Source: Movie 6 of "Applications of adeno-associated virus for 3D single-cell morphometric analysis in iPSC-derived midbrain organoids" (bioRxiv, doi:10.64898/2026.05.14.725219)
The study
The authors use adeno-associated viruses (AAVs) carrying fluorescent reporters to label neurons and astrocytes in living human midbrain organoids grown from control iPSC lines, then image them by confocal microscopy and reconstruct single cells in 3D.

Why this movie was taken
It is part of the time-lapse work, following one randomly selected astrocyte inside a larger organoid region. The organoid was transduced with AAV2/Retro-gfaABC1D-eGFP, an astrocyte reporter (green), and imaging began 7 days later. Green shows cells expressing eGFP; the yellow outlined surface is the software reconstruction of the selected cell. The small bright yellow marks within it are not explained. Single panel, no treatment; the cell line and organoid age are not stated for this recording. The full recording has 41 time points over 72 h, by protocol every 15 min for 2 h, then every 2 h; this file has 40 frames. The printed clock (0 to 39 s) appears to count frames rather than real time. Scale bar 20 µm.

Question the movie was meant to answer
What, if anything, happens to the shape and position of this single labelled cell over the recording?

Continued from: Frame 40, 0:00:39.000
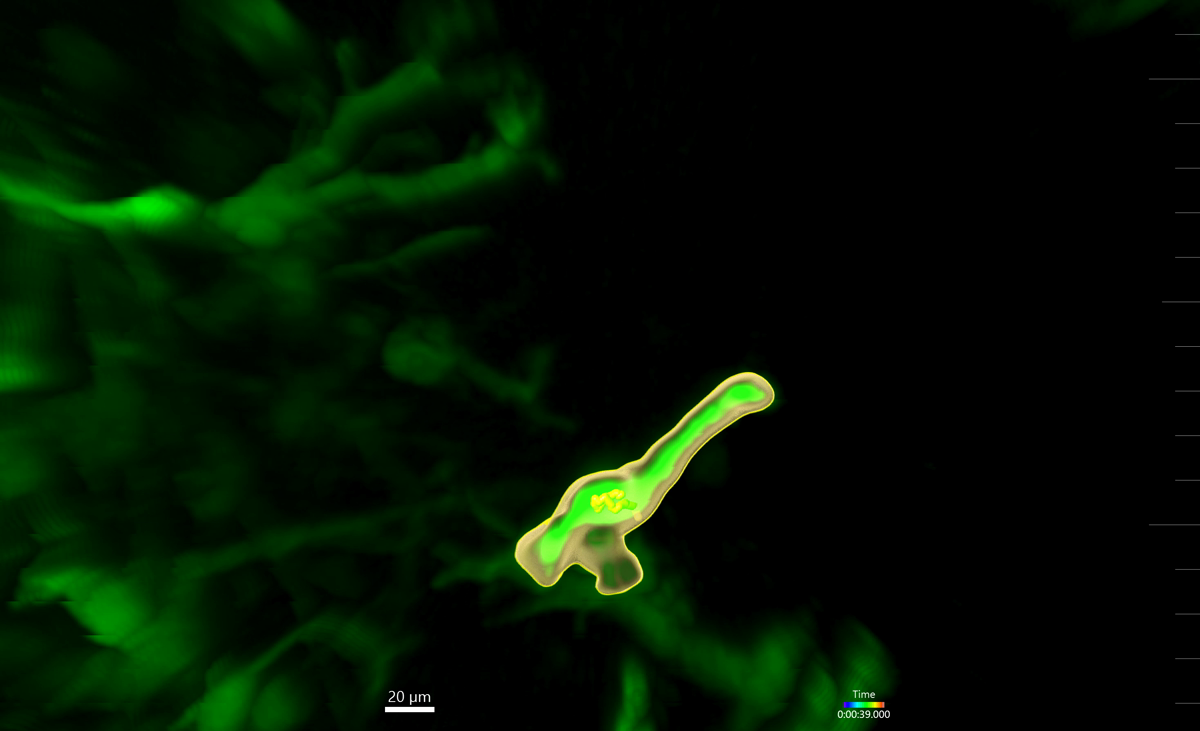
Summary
Midbrain organoids contain neurons and glia. Here an AAV-delivered gfaABC1D promoter makes eGFP that fills astrocyte-lineage cells, so their shape can be followed. Shape changes of this kind usually reflect actin assembly, actomyosin contraction and microtubule support, none of which is labelled here.

The selected cell begins compact, about 54 µm across including its lobe, and through clock 8 mainly drifts with its tissue. By 9–10 it lengthens and forms short end protrusions. A flank arm grows at 13–15, drops to a stub at 20 and is gone by 23. Two far-end processes grow at 16–25; the inner one collapses at 27, while the outer one survives, pauses, and extends again at 33–35. By 39 the cell spans roughly 125 µm, stays strongly eGFP-positive and has a stable polarised shape. If later frames are 2 h apart, outgrowth runs mostly at about 1.5–4 µm/h. Neighbours also extend processes, mostly by 20, and one compact cell body translocates at 35–39.

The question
The cell changes shape strongly but barely relocates. It turns from a compact body with a blunt lobe (0) into an elongated cell with one dominant process (30–39), after extending and withdrawing others (13–27). The thickest part of its body shifts about 15–20 µm: roughly 8 µm is early drift largely shared with neighbours (0–5), and most of the rest comes by 20, away from the side where the long process forms. It then holds its place and does not follow that process.

The movie answers clearly for overall shape, because eGFP supports the main arms independently of the surface. It answers partly for position, since drift is uncorrected, and for fine detail: the underside bulge (27–39) may be a segmentation merger. One untreated cell cannot show how typical this is, or why it happens. A second cell followed in the same organoid (Movie 5) stays compact until about 24, then travels some 150 µm, so behaviour clearly varies between cells.

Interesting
A neighbouring eGFP-positive body slides about 50–60 µm along a long process (35–39) that took shape over 31–33, leaving a dimmer cell in place. It could be a migrating progenitor, immature astrocyte or neuron with leaky reporter expression. I am fairly sure of the movement, unsure of identity. A nuclear label, post-imaging SOX9, GFAP and DCX staining, and myosin II inhibition would test this.

The selected cell keeps one process and loses its rivals, the inner arm collapsing faster than it grew (27), just as a neighbour's very faint thin process reaches the same spot (27–30). This could mean competition for cytoskeletal material or adhesion, or contact-triggered withdrawal. The sequence is clear, contact and cause are not. Imaging actin and microtubules with a membrane label on the neighbours, or laser-cutting the dominant process to see whether another regrows, would test it.

Several cells send processes into the same dark space between 10 and 20. This could be outgrowth along a free edge, or a response to mounting or light. I am moderately confident it is shared. Labelling all cells and matrix, and comparing with unilluminated organoids, would help.

